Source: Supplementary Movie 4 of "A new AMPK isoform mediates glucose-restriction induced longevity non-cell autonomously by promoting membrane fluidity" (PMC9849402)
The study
The authors feed C. elegans either normal E. coli (ad libitum, AL diet) or a ΔsucA E. coli mutant that is low in glucose (glucose-restricted, GR diet), and study lifespan, fat and membrane properties, and the part played by the energy-sensing kinase AMPK.

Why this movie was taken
It is one of a set of FRAP (fluorescence recovery after photobleaching) recordings comparing the two diets in different worm strains. This worm is an aak-2(ok524) mutant (aak-2 encodes a catalytic subunit of AMPK), at larval stage L2-3. It is probably on the GR diet, with Movie 3 as its AL partner; this is inferred from the movie order, not stated. Green is membrane-associated GFP (GFP-CAAX, Pglo-1 promoter) in intestinal cells. The small circle marked 1 appears to be the bleached region (stated radius 0.75 µm, 488 nm laser, 5 s). Confocal; the methods give one image every 2.0 s for 90 s after bleaching; the file has 41 frames. No clock or scale bar is visible.

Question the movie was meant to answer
After bleaching a small spot of intestinal membrane in this mutant, does fluorescence return there, and if so how fast and how fully?

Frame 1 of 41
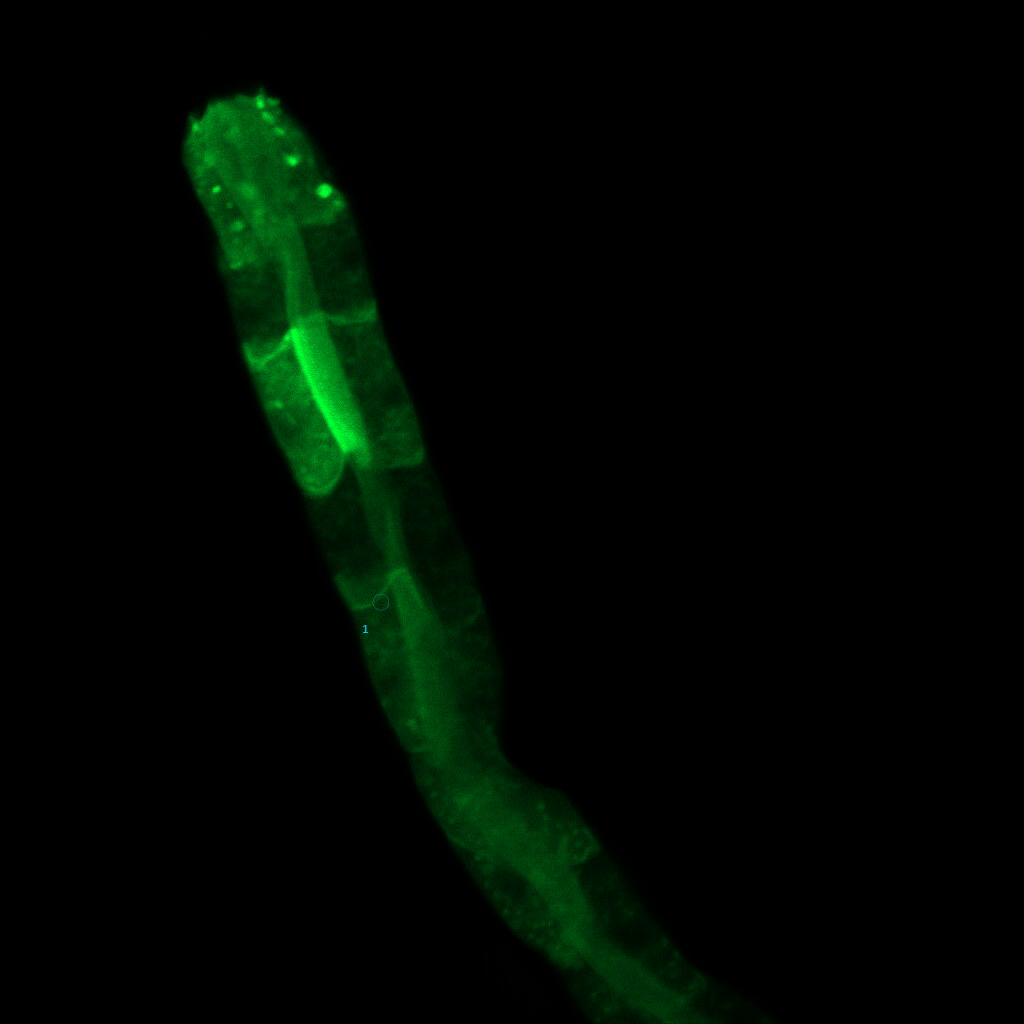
The gut of this young worm is a tube of large epithelial cells, joined in rings around a central lumen. In these cells GFP-CAAX is held in the inner leaflet of the plasma membrane by a lipid tail, so it outlines the broad apical surface facing the lumen and the thin lateral borders where neighbouring cells meet. Label differs greatly between cells: one stretch of apical membrane is far brighter than the rest, probably because expression is uneven, so brightness should not be compared from cell to cell as a measure of membrane state. The blunt, bright end of the gut is probably its front, and is called the head side here.

The membrane at the circle has not been bleached yet. A lateral border runs unbroken from the body-wall side to the lumen and crosses the head-facing part of the circle about as brightly as it does on either side; cytoplasm and internal membranes around it also carry a good deal of label. This is the baseline against which recovery will be judged. After bleaching, unbleached GFP-CAAX must move in, mainly by diffusing along the bilayer, perhaps with some exchange through cytosol or vesicles. Fluid, loosely packed lipids should let it in quickly; rigid membrane should slow it. In this mutant, lacking one AMPK catalytic subunit and probably glucose-restricted, that refilling tests whether membrane fluidity under this diet depends on AMPK.

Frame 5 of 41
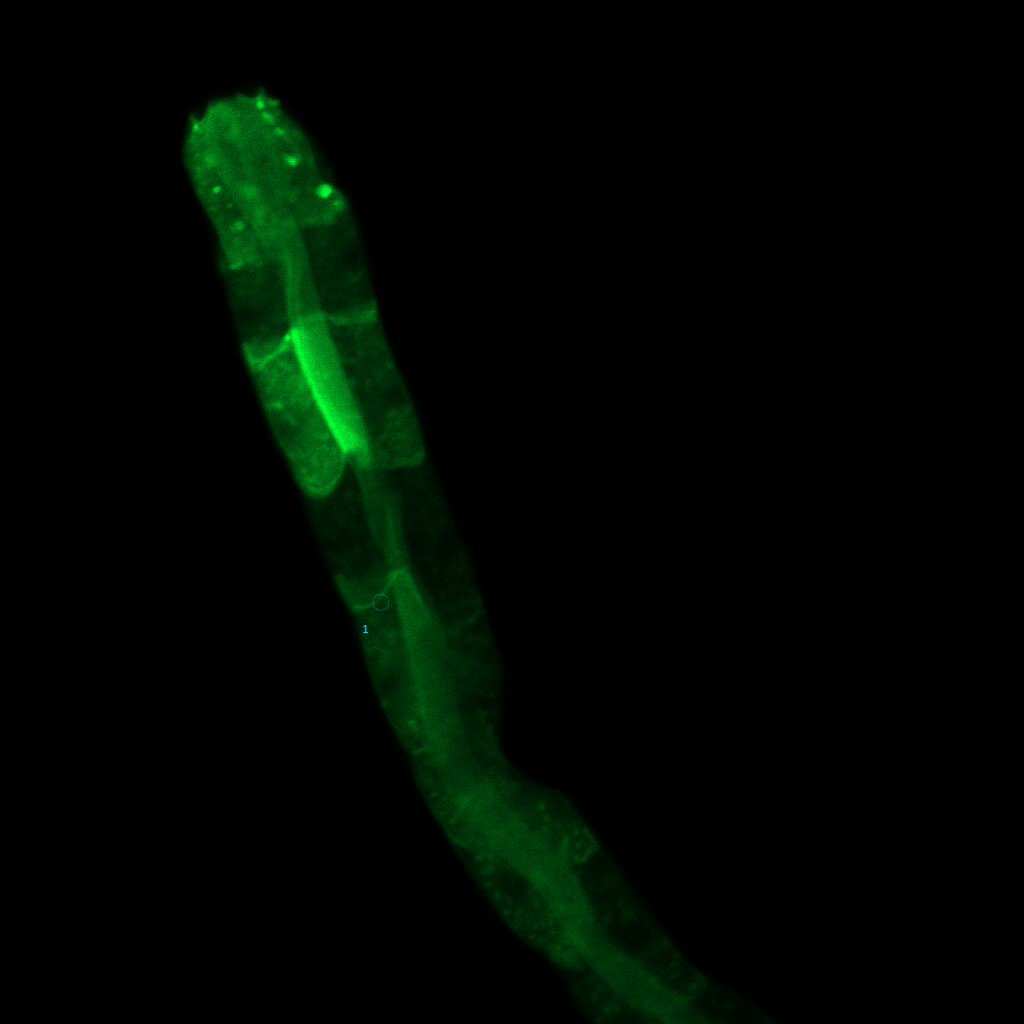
The lateral border and its neighbours hold a steady amount of GFP-CAAX over the first 8 s (at the stated 2 s per image), as expected for membrane in which label is already spread out and exchanging evenly. The border stays continuous from body wall to lumen, crossing the head-facing part of the circle, and the signal inside the circle varies by only a few per cent. No gap is present to refill, so these frames say nothing about how fast the label moves.

They do show two things that matter later. Ordinary imaging bleaches little GFP here: the whole gut loses only about 2 to 3 per cent over the baseline. The signal at the circle is also a mixture, because the thin border rises only about half again above the diffuse label on both sides of it. That diffuse part probably comes from cytoplasm, internal membranes and membrane above and below the focal plane, so a recovery measured in the circle will not report plasma membrane alone.

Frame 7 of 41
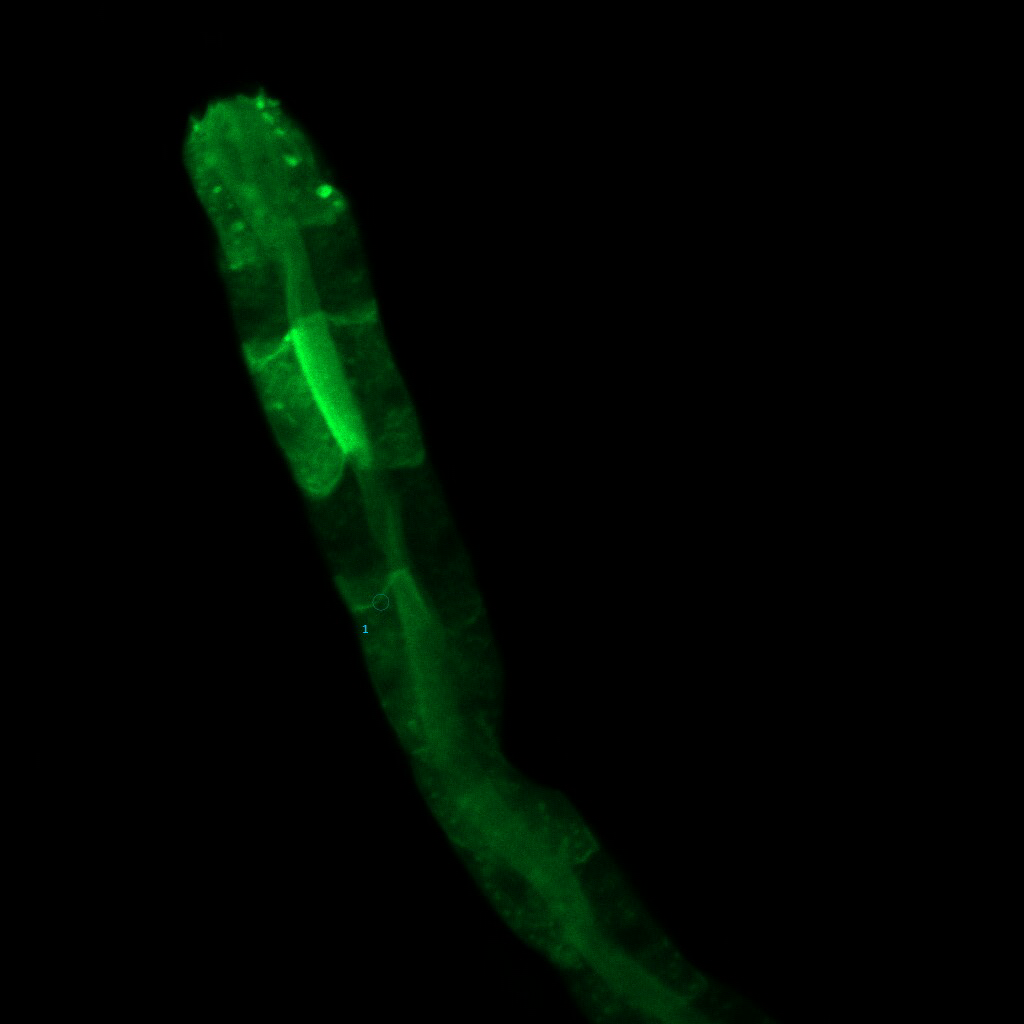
The lateral border is still intact about 12 s into the recording, the last image before the bleach. GFP-CAAX runs along it without a break, past the circle to the apical membrane, and the signal at the circle is the same as in the first frame. Neither neighbouring cell is gaining or losing label, so the membrane pool is at steady state.

The intestine is almost still: the border has moved by no more than about 0.1 µm, if the circle has its stated radius, and the worm is probably immobilised. A sudden loss of signal at the circle could therefore not be put down to movement. The border lies across one side of the circle rather than through its centre, so a later shift of a few tenths of a micrometre would change how much membrane the circle samples without any GFP diffusing.

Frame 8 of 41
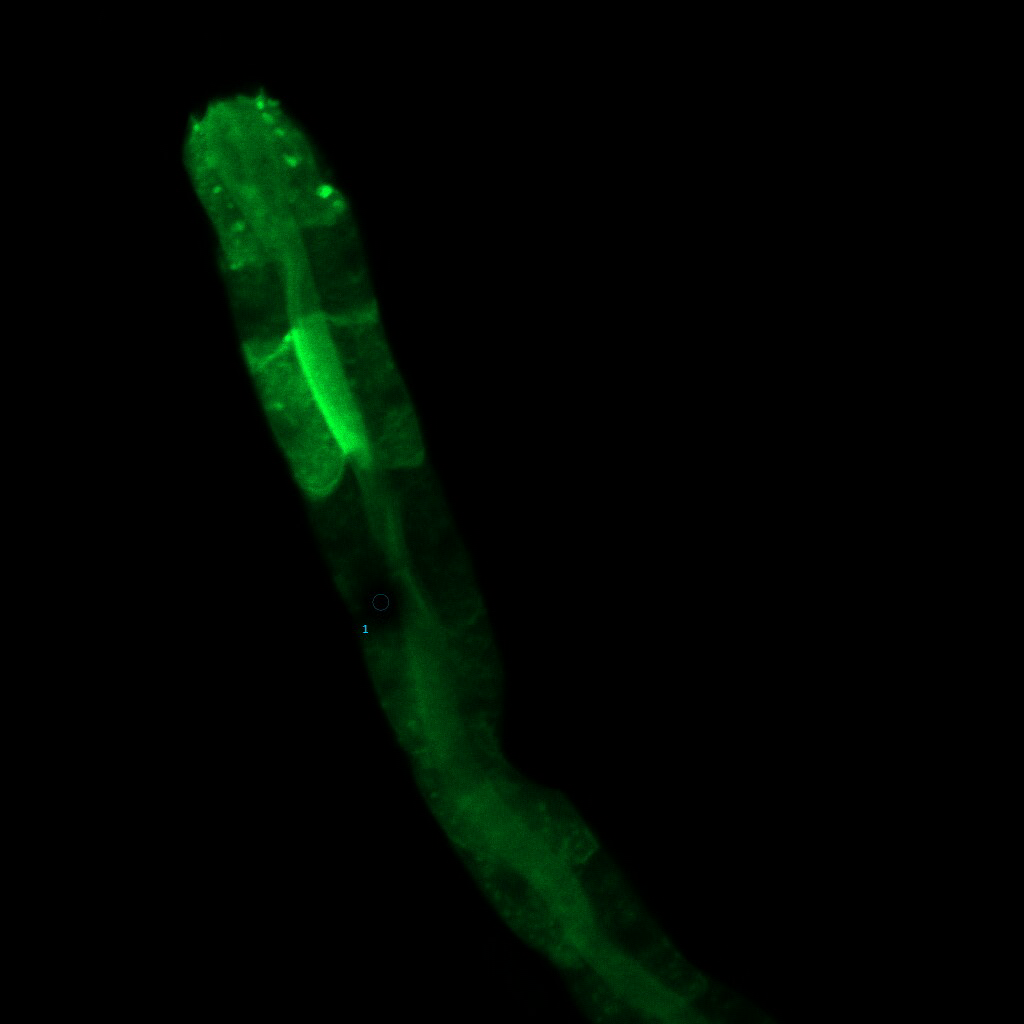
The bleach happens here, between these two frames. The laser destroys GFP fluorescence along almost the whole lateral border, from body wall to lumen: the circle loses about 95 per cent of its signal, the apical membrane where the border meets the lumen more than half, and even the far edge of the apical membrane about a third.

The loss is still half-complete about four circle radii from the centre, some 3.3 µm if the stated radius is right, and is detectable at twice that distance. It includes the cytoplasm of both neighbouring cells. A smooth, roughly round zone that ignores cell boundaries suggests spread of laser light above, below and around the focus. Mobile GFP-CAAX passing through the beam during the stated 5 s exposure probably widened it along the membranes. The opposite lateral border and the brighter cells toward the head keep their label, so the loss is local.

Recovery starts from this frame. Because diffusion time grows with distance squared, refilling this wider zone could take many times longer than the nominal spot, even in fluid membrane. The zone also removes a large share of the nearby pool, so full return should not be expected.

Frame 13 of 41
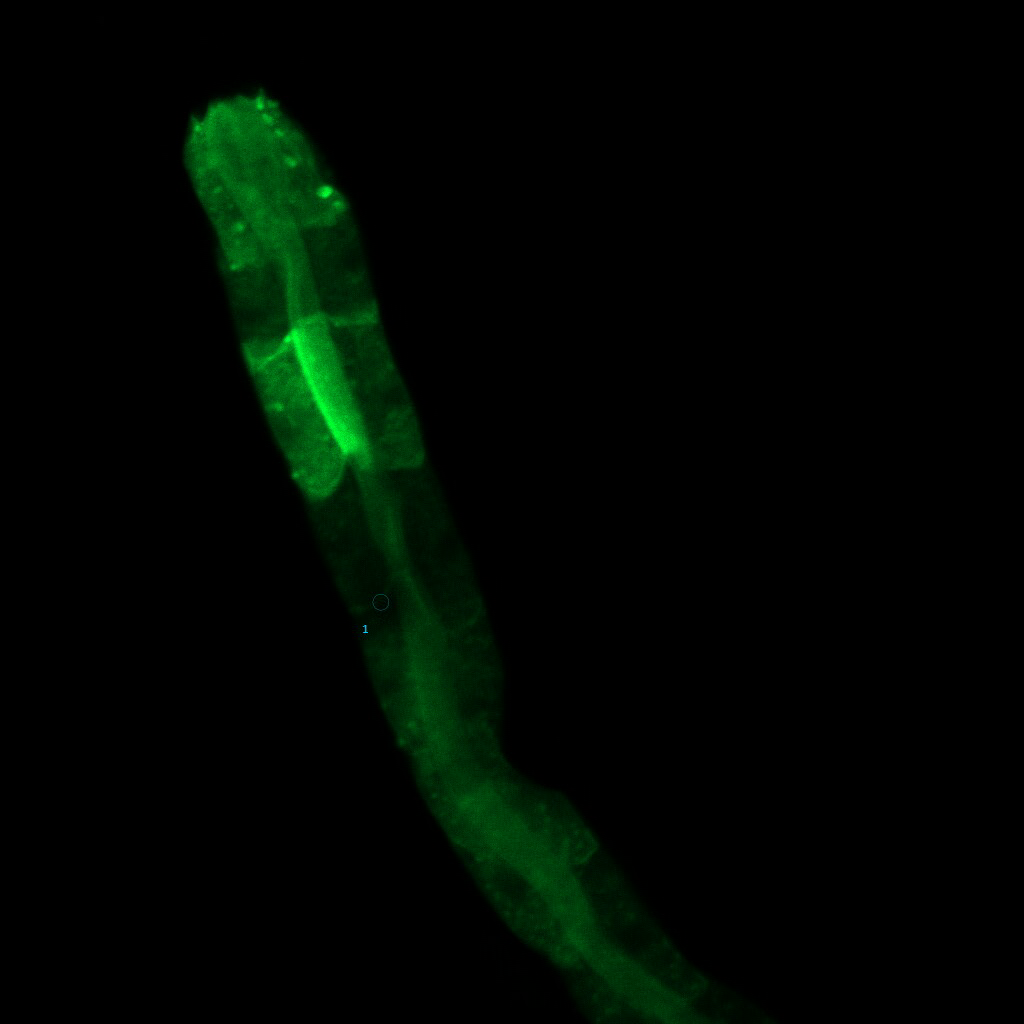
Unbleached GFP is moving back into the bleached zone from all sides, and the circle has already regained about a quarter of the signal it lost, roughly 10 s after the bleach. A stub of lateral border is visible again on the body-wall side, and a short faint length of border has also reappeared where it leaves the apical membrane. In the circle the gain is diffuse, with no clear border yet.

This pattern, in which the edges regain label before the centre, is what diffusion from surrounding membrane would produce. Much of the returning signal is haze away from the border, probably GFP in the cytoplasm or on internal membranes, which can spread independently of plasma-membrane fluidity. The brighter cells toward the head stay steady and the gut around the circle has hardly moved, so neither a general brightness change nor drift explains the gain. The GFP-CAAX here is therefore at least partly mobile, but its final recovery remains open.

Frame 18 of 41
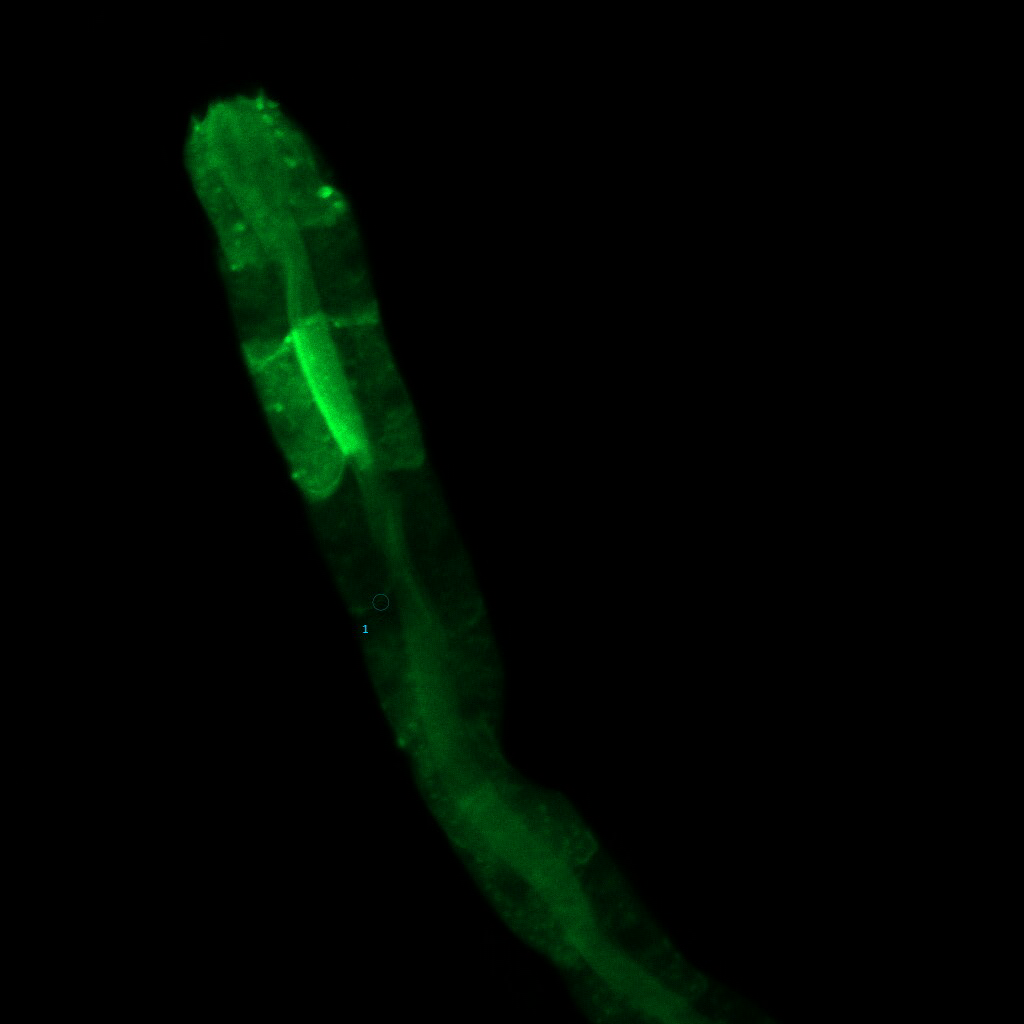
Unbleached GFP-CAAX is moving inward along the lateral membrane from both ends. About 20 s after the bleach the circle has regained roughly a third of its lost signal. The stub on the body-wall side is brighter and extends as a thin line toward the circle, and on the lumen side a similar faint line runs from the apical membrane to the circle's edge. The two do not yet clearly meet.

The border on the lumen side stands out from its surroundings about as well as that on the body-wall side, so supply is not one-sided: label probably enters from basal membrane at one end and from apical or neighbouring lateral membrane at the other. The apical membrane itself was dimmed and is gaining little, so it is a poorer reservoir than usual.

The steady rise is what diffusion gives when the bleached zone is several micrometres wide. Lipid-anchored proteins in fluid membranes elsewhere would also need some seconds to refill such a zone, so the rate by itself does not show stiff membrane.

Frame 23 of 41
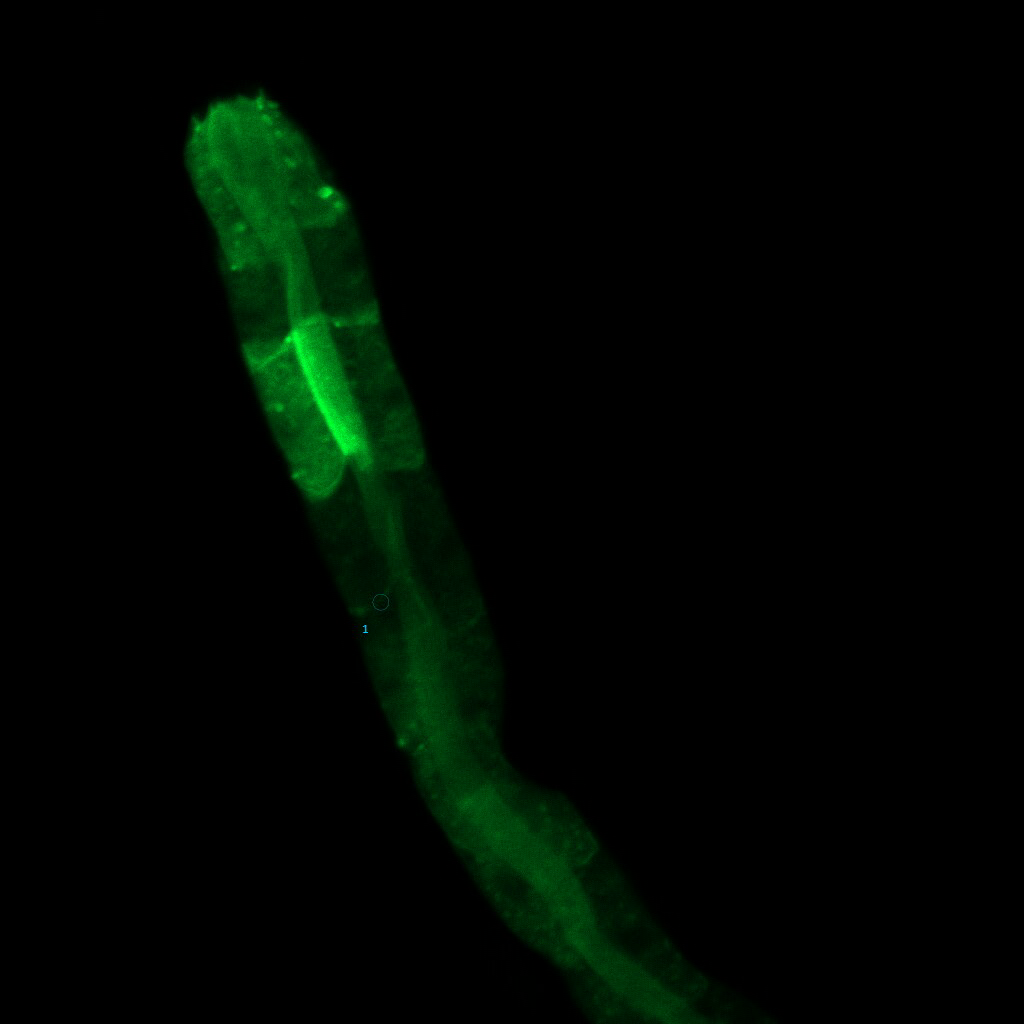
Unbleached GFP-CAAX keeps returning, but each interval now brings less: about 30 s after the bleach the circle has regained some two fifths of its lost signal, most of it in the first 15 s. The body-wall stub, where lateral membrane meets basal membrane, is brighter and more compact. From the lumen side a faint line again leads from the apical membrane to the circle, as it did 10 s earlier, so refilling from both ends is holding up.

The slowing need not mean that molecules are held in place. The membrane and cytoplasm just outside the circle were bleached too and now hold only about half their starting label, so the difference that drives net movement into the circle has become small. The bright stub is less easily explained: freely mobile label should spread from it into the dimmer membrane beside it. A held-back fraction would give that, and so would a small focus shift where basal and lateral membrane overlap. The lateral border has shifted by a few tenths of a micrometre, so focus cannot be dismissed. The brighter cells toward the head are steady, so imaging has not noticeably faded the label there.

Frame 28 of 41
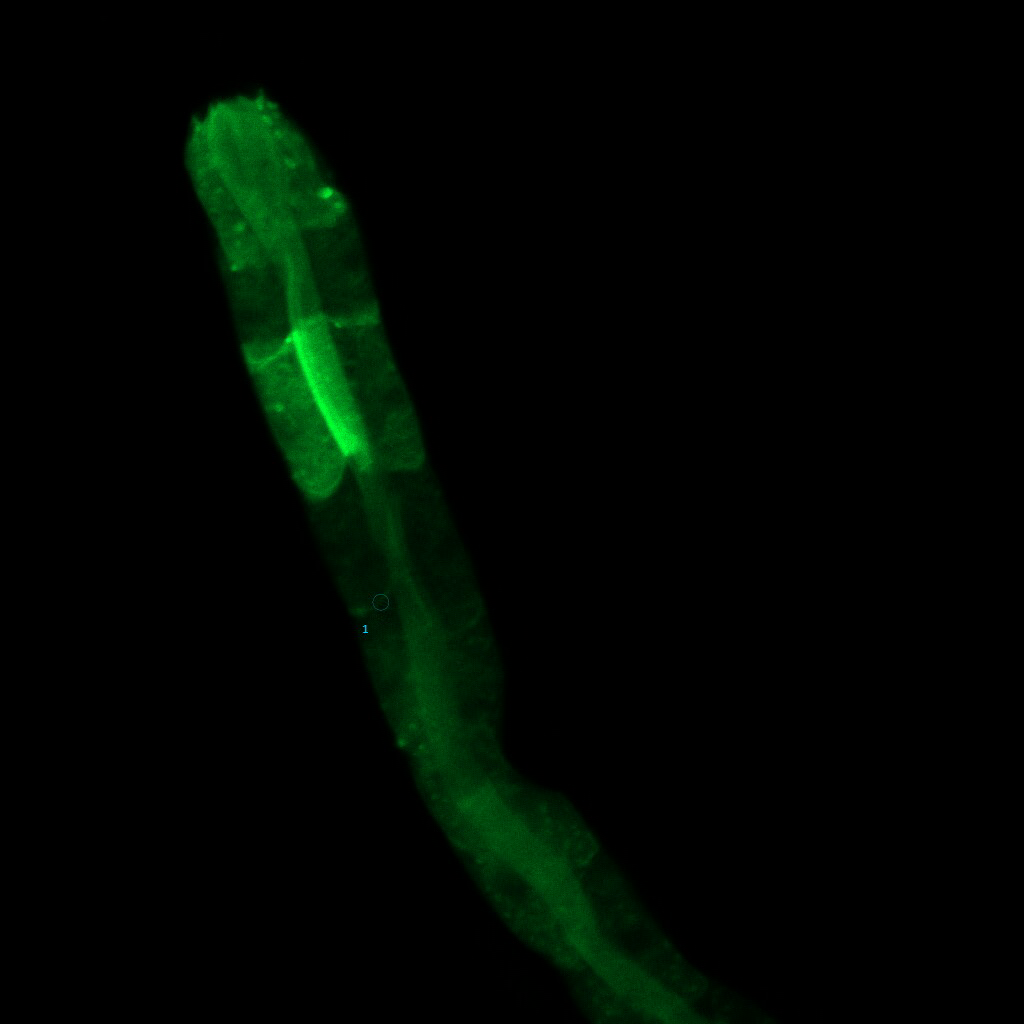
The bleached lateral membrane gains GFP-CAAX more slowly between about 30 and 40 s, with the circle rising from about two fifths to a little under half of its lost signal. The lengths of border on the body-wall and lumen sides now probably meet: when neighbouring frames are averaged, a thin, dim line runs from the stub through the circle to the apical membrane. It stands out from its surroundings only about a third as strongly as the original border, and in any one frame is close to the texture of the cytoplasm.

The thin line shows that some label reaches the middle of the bleached membrane, so the border is not sealed off by an immobile pool. The haze around it has recovered proportionally more, which suggests that a good part of the circle's gain is cytoplasmic or internal GFP. The body-wall stub is at its brightest and still much brighter than the membrane next to it. Slow diffusion or a held-back fraction would give that step, but basal and lateral membrane may overlap at the stub and keep it bright even after mixing. The brighter cells toward the head remain steady, which argues against general fading hiding a gain.

